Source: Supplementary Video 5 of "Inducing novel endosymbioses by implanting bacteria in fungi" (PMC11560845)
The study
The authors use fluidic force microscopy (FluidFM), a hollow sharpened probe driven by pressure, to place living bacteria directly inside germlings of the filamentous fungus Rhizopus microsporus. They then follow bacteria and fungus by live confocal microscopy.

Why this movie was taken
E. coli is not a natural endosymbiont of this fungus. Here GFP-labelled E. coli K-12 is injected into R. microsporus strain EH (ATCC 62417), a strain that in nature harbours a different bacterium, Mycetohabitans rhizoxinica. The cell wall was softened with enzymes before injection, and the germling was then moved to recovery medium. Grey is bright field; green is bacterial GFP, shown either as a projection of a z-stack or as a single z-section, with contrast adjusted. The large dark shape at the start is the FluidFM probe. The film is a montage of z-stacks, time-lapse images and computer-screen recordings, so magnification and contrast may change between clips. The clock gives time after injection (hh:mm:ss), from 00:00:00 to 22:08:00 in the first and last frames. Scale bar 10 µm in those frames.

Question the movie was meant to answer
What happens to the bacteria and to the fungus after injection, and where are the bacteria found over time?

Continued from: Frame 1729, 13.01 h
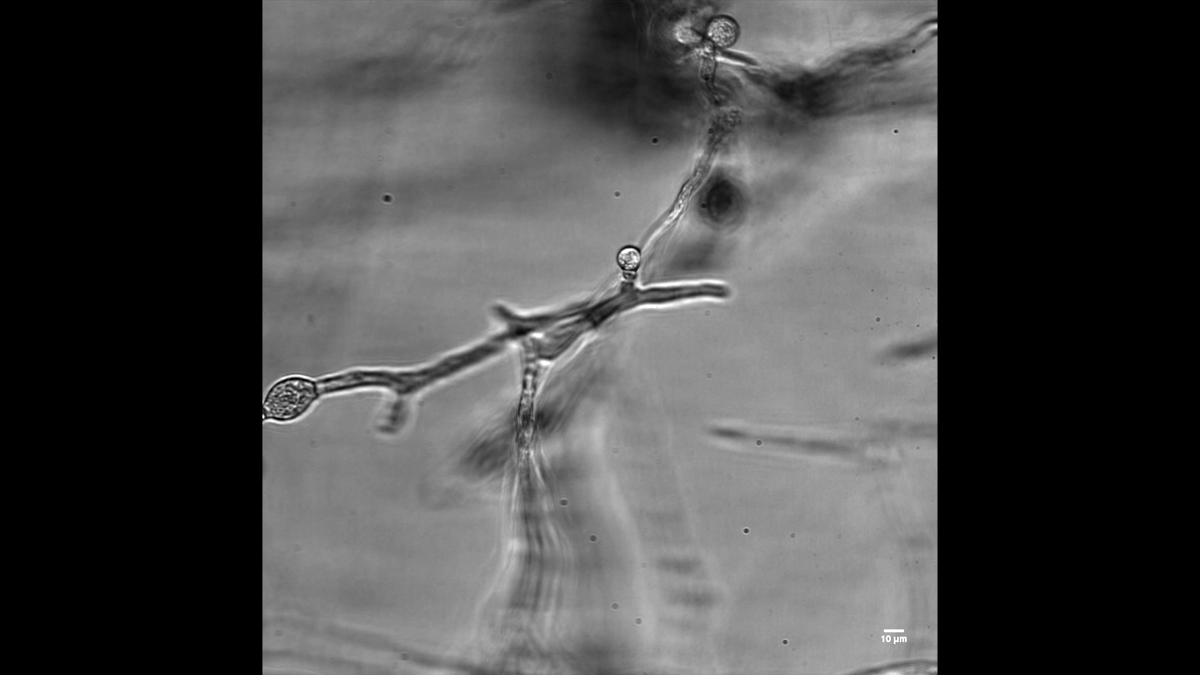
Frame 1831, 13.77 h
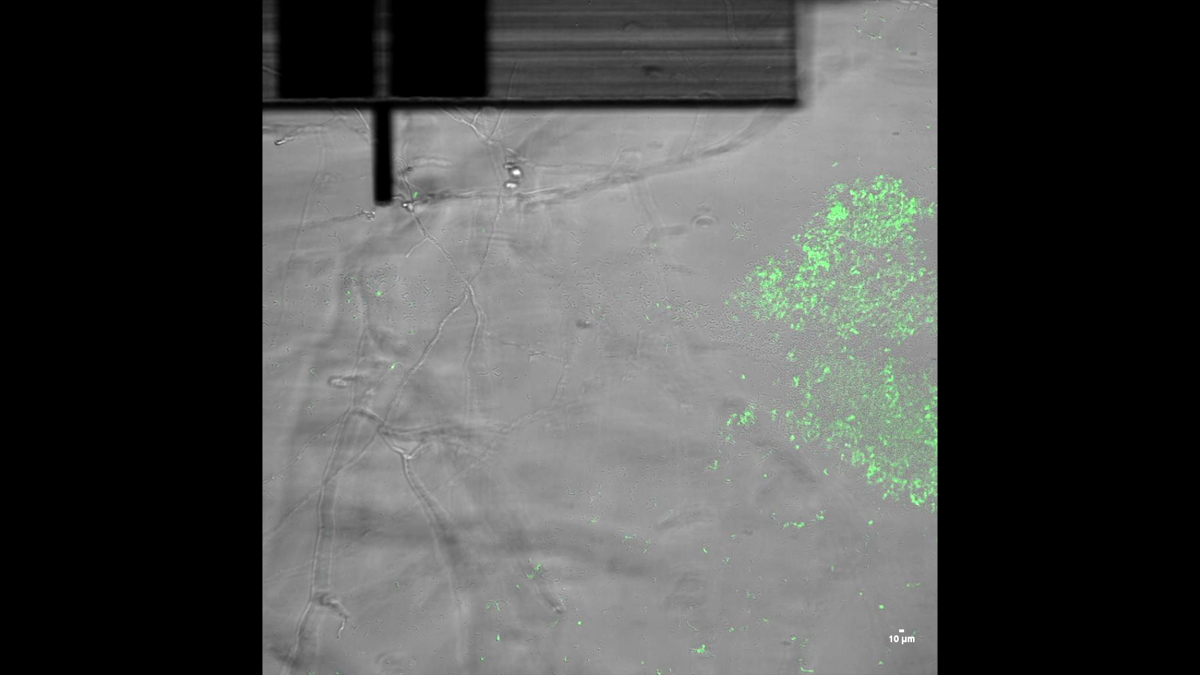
The fungus now shows compartments in three states, and E. coli also grows freely in the medium. The magnified clip changes focus rather than time, so GFP patches that seem to shift along tilted hyphae are not moving. In the sharp plane, a solid GFP column about 55 µm long ends squarely against a clear, nearly granule-free stretch of the same hypha, about 70 µm long. Cross-walls are visible at both ends of that clear stretch. A patchier GFP segment of about 75 µm lies beyond it and stops at a further cross-wall, after which the hypha has pale, granular, GFP-free contents. No level shows GFP in the clear stretch, so septa really do separate these compartments. The clear stretch has probably lost its cytoplasm, so sealing may protect the living branches rather than only confine bacteria.

The low-magnification overview shows a GFP cloud at least 350 by 600 µm, with bacteria scattered beyond it and no hyphal outline enclosing them. E. coli has therefore escaped and probably multiplied outside. The cloud's distance from the probe tip is compatible with hyphal rupture, but settling or drift of leaked cells remains possible. Most hyphae in this plane lack GFP, though filled ones may lie out of focus.

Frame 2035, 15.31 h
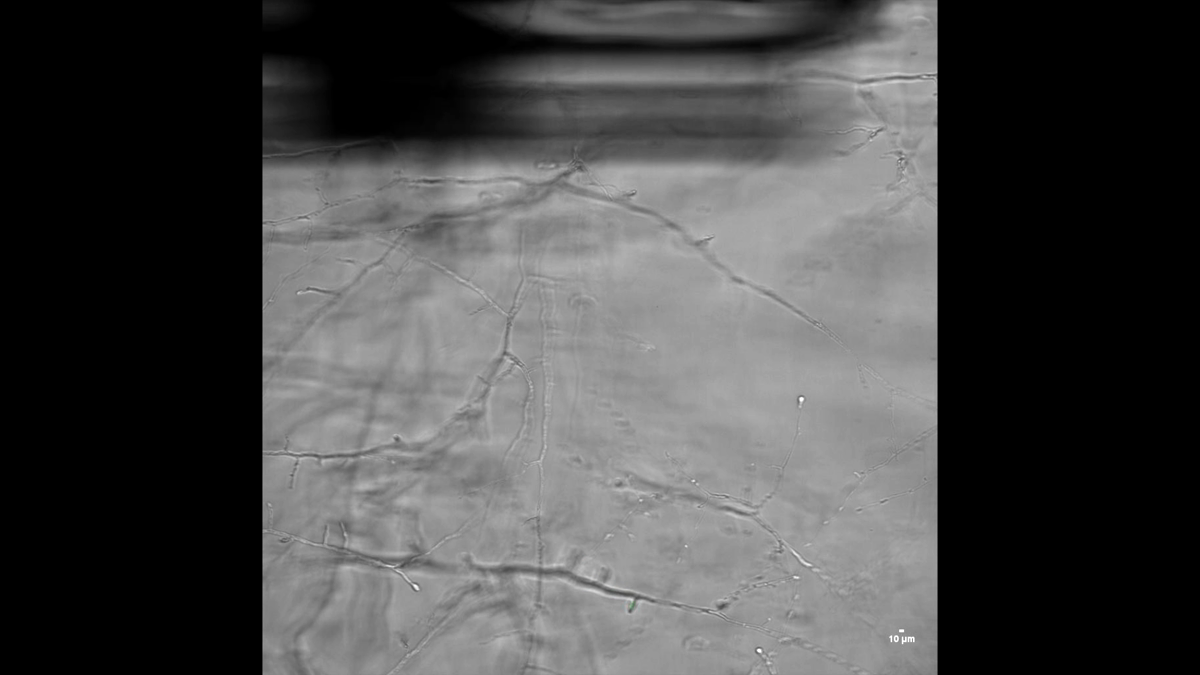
The fungus has built a deep three-dimensional mycelium in which E. coli occupies only certain segments, leaving many branches apparently free of it. Nothing grows or moves here: the focus rises from near the dish floor past the probe, so GFP comes and goes with depth. Just above the floor, one hypha is filled with GFP over roughly 600 µm, including its short side branches, confirming that filled hyphae were out of focus in the previous view. Shorter filled segments recur higher up, often ending while the hypha continues without GFP. In the highest plane almost every sharp hypha lacks GFP, apart from a tiny patch in a side stub. Outgrowth has probably continued from compartments sealed off from the bacteria, though dim signal or sparse bacteria could be missed.

The extracellular GFP cloud disappears within the first focal steps, so it is a thin layer near the floor. This favours escaped bacteria settling and multiplying there, and weakens its position as evidence for where a hypha ruptured.

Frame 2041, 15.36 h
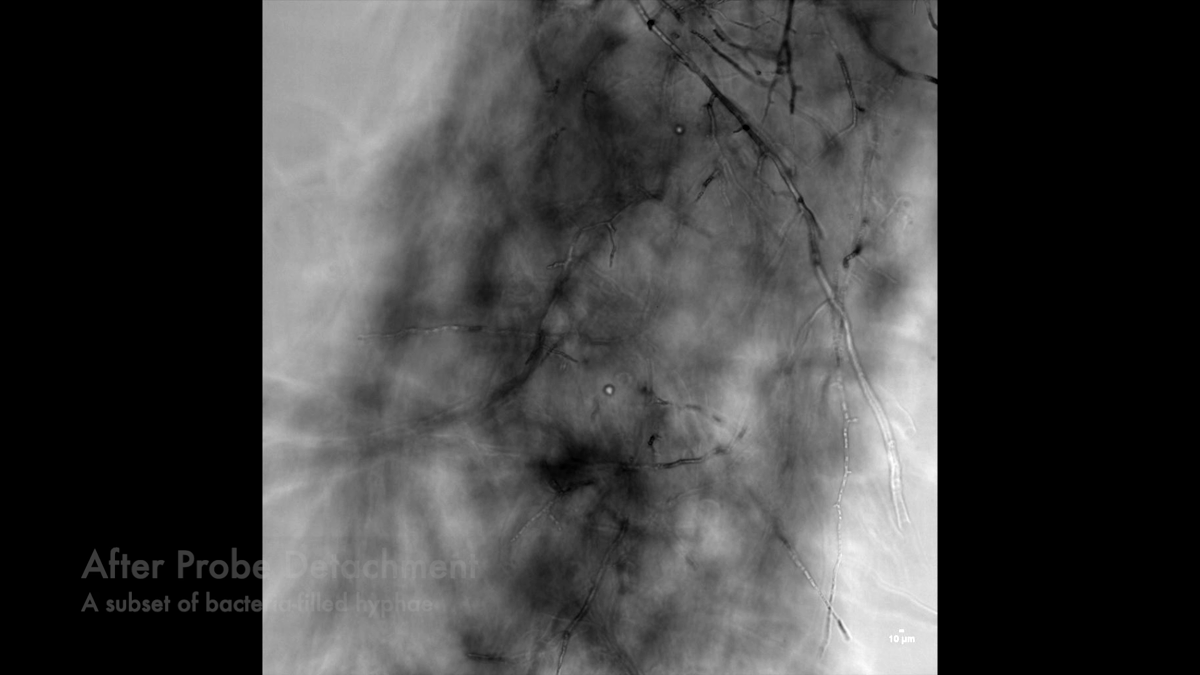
The fungus persists as a dense, many-layered mycelium after the probe is removed, so one injected germling and the E. coli growing inside it have not stopped it from building a large branched colony. This is a new field and the clip changed abruptly, so the denser hyphae cannot be read as growth over this interval.

The hyphae differ sharply in their contents. A broad main hypha bears many short side branches, several with dark, dense segments, while its far end looks pale. A thin hypha is beaded and clear along one stretch, next to a short dark block. This resembles the earlier patchwork, with cytoplasm probably kept in some stretches and vacuolated or withdrawn in others, though tilt and focus also alter bright-field contrast.

The caption announces bacteria-filled hyphae, but no GFP is evident in this plane. The dark segments therefore cannot be called bacterial columns; they could equally be condensed fungal cytoplasm. E. coli may lie at another depth.

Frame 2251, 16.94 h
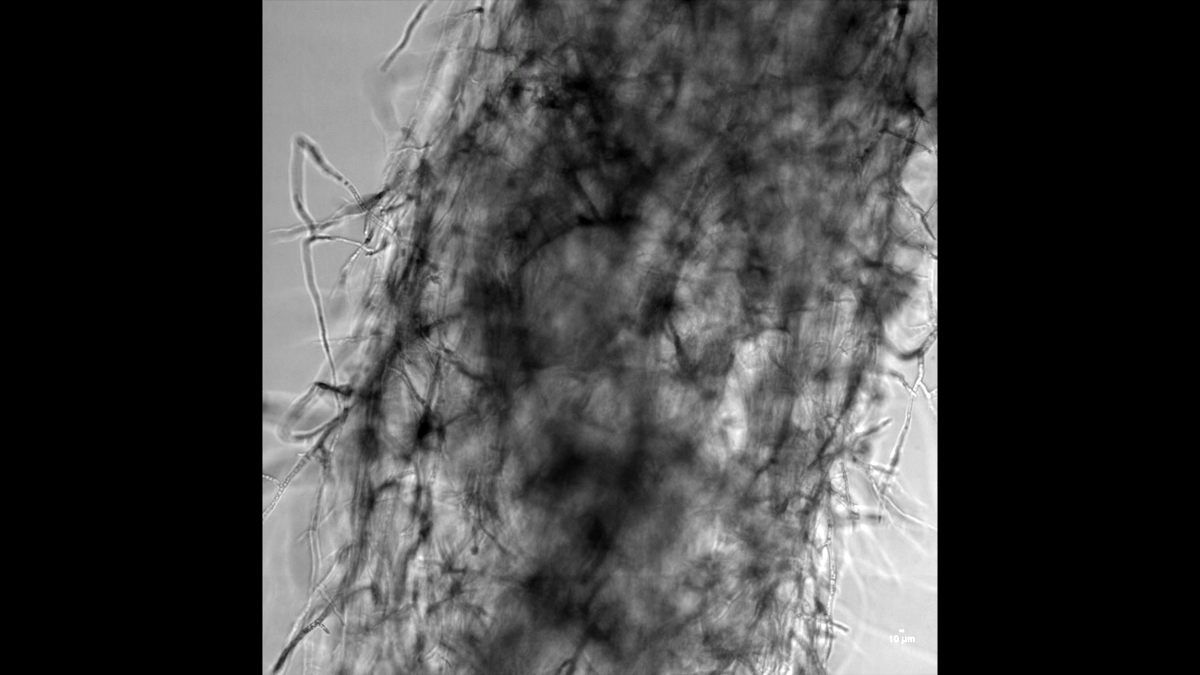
E. coli persists inside a small part of the fungus, while most of the thick mycelium appears free of it. The focus steps through depth here, so the denser hyphae are deeper layers coming into view, not growth, and the passing GFP is not bacterial movement.

Midway through the stack, GFP fills narrow, hypha-shaped stretches that succeed one another from level to level along one line. Taken together they form a tilted, branched track roughly 0.9 mm long with several side arms, confirming that bacteria lay at another depth. So one main hypha and its branches are packed, with a few breaks, rather than scattered hyphae throughout the mat. The track's ends and breaks could be septa or simply where the hypha leaves focus.

Many dark segments stay GFP-free even when sharp, so they are more likely condensed cytoplasm or overlapping hyphae than bacterial columns. Sharp hyphae at the colony margin also lack visible GFP. This fits outgrowth from bacteria-free compartments, though the thick mat could hide weak signal. The extracellular cloud is not seen here, but this stack may not include the same floor area.

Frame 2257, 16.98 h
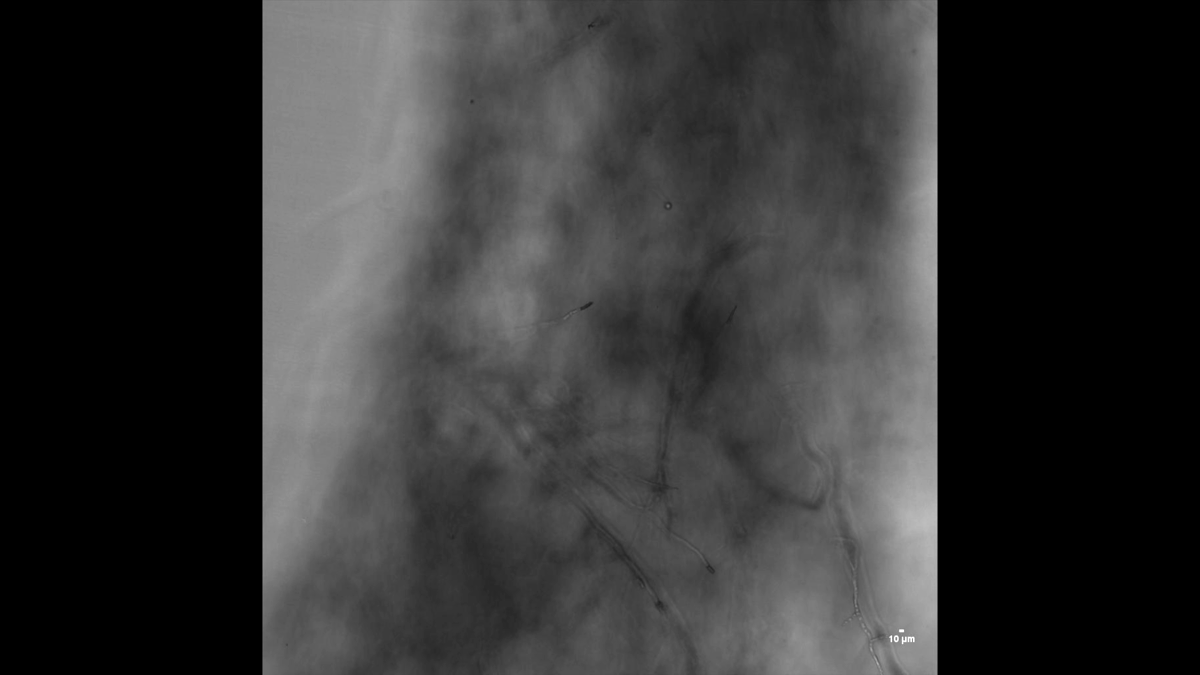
The fungus did not measurably change over this interval. The view jumps abruptly to a sparse level at the edge of the colony's depth, with the thick mycelium now a blurred shadow of similar outline, so the apparent loss of hyphae is not collapse or lysis.

The few hyphae in focus here show how the fungus partitions its contents. At least two thin hyphae end in short, dark caps roughly 20–25 µm long, while the stretch behind looks pale. This fits cytoplasm concentrated at the tip with a vacuolated region behind, as filamentous fungi often do when exploring, though a tip tilting through focus could also darken. Another hypha is beaded and forks finely, and several radiate from one node, possibly rhizoid-like branching.

No GFP is evident in these hyphae and no extracellular cloud appears. This agrees with outgrowth from bacteria-free compartments, but sparse or dim E. coli could be missed.

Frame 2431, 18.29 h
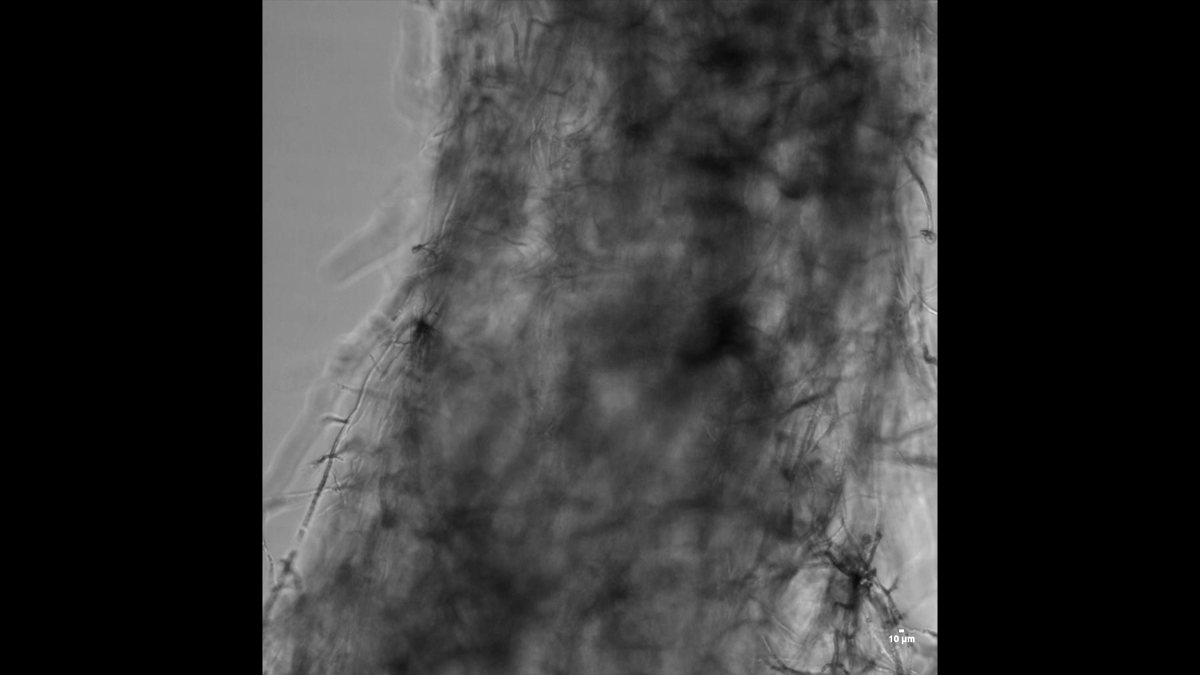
E. coli persists in a few long, branched hyphal tracks, and most of the surrounding hyphae show no GFP. Focus moves through the mat here, so the hyphae that sharpen and then blur are not growing or collapsing, and the GFP that comes and goes does not show bacterial movement or death.

Along one flank, GFP fills a track that passes from level to level and gives off side arms. Its branching pattern repeats that of the filled hypha in the previous stack, so the two views overlap and this is one bacteria-filled hypha and its branches, about 1 mm long with at least one gap near the margin. A second track runs for 0.5 mm or more near the opposite flank, with fainter pieces between. These shapes suggest bacteria inside hyphae rather than a loose cloud, probably descended from cells carried apart by early flow. Gaps could be sealed compartments, though tilt could create some of them.

This corrects my picture of a bacteria-free margin: some filled hyphae lie near it, although the outermost sharp hyphae still lack visible GFP. At the final level, short branches radiate from a dark node, which strengthens the case for rhizoids; no sporangium is evident.

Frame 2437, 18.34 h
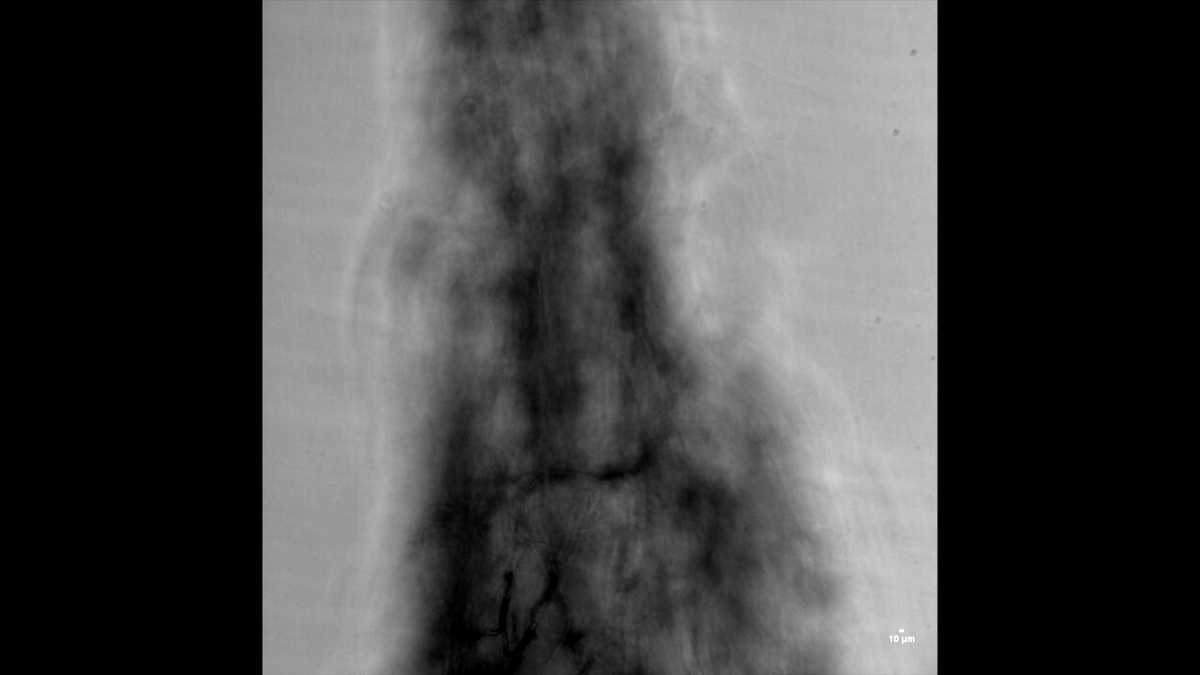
The fungus shows no measurable growth or loss over this interval. The view jumps abruptly to another level, and probably another field, where the mycelium appears as a narrower, mostly blurred mass, so neither the narrowing nor the clearer medium beside it means that hyphae collapsed or retracted.

The few sharp hyphae here are thick and dark. One ends bluntly after roughly 100 µm, and another leads to a node from which very fine filaments fan out. This repeats the radiating pattern seen earlier and modestly supports rhizoid-like branching, which in Rhizopus normally forms at nodes and anchors the colony. The darkness could come from dense cytoplasm, wall pigment or hyphae meeting air, so it does not show bacterial filling.

No GFP or sporangium is evident. In other work, this fungus depends on its native M. rhizoxinica to sporulate, but one focal level cannot show whether sporulation has failed here. E. coli may still occupy segments at other depths.

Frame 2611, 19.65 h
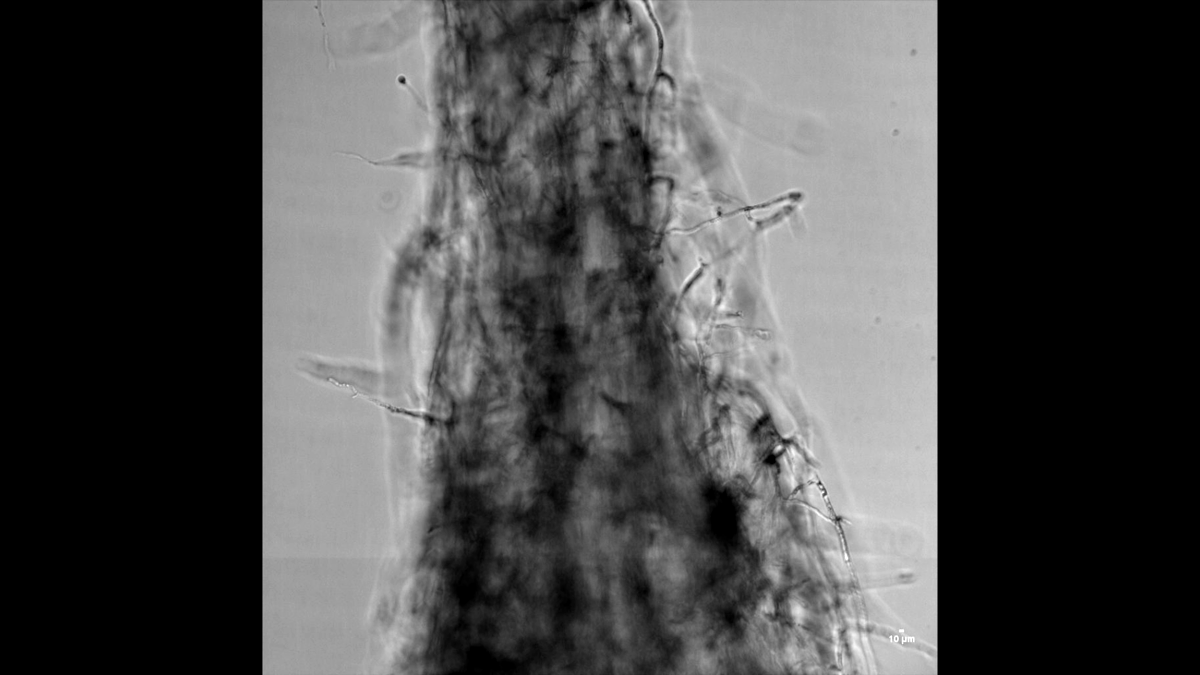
E. coli persists deep in this part of the mycelium, in only a few lines of hyphae. Focus steps through the mat here, so neither the sharpening hyphae nor the fading GFP shows growth or bacterial death. Bacteria fill narrow tracks that continue from level to level. The longest line spans roughly 0.8 mm with short side arms and small breaks, and a second, patchier line includes a Y-shaped branch, as expected for packed cells inside branched hyphae. Smaller patches lie near branch points. The breaks could be sealed compartments or parts of tilted hyphae. The dark cross-hypha has no GFP even when sharp, so its darkness is probably fungal material rather than bacteria.

At the last levels, slender hyphae project beyond the mat without visible GFP, consistent with outgrowth from bacteria-free compartments. One short stalk carries a dark knob about 15–20 µm across, perhaps a swollen tip, a chlamydospore-like cell or a very young sporangium. It cannot establish sporulation.

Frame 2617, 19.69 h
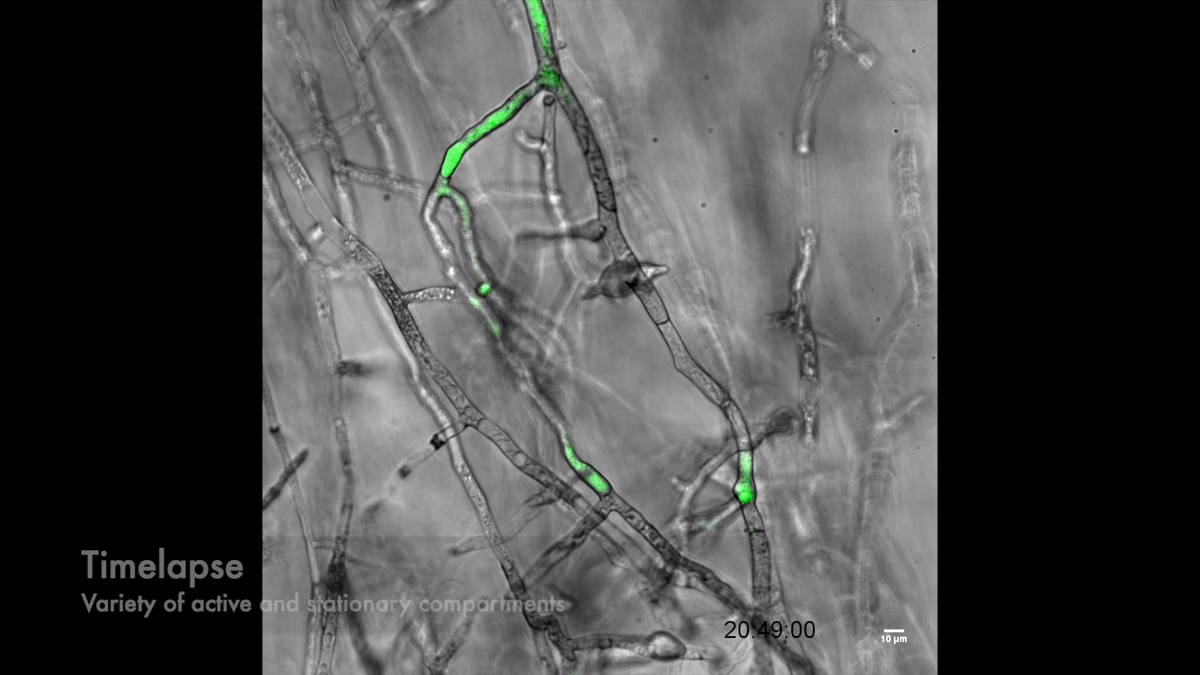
The fungus holds E. coli behind physical cross-walls in at least some hyphae, and septa are visible again in this magnified clip at 20:49. It is a new view, so differences from the previous frame are not growth.

One GFP-packed segment about 30 µm long ends in a smooth, rounded face, directly against a branch point whose cytoplasm is granular, vacuolated and GFP-free. Another hypha has distinct septa on either side of a short GFP stretch, some distance from it, which is brightest in a slight bulge. At the upper fork, bacteria fill one arm but not the other. Tilt through focus cannot easily explain such boundaries between sharply focused stretches, although a packed column could also end without a wall. Faint specks just past one septum could be a few bacteria or background.

Neighbouring compartments range from densely granular to vacuolated or nearly clear, so sealing probably separates living cytoplasm from spent stretches as well as from bacteria. The caption calls some compartments active and others stationary, but this moment shows no motion to tell them apart.

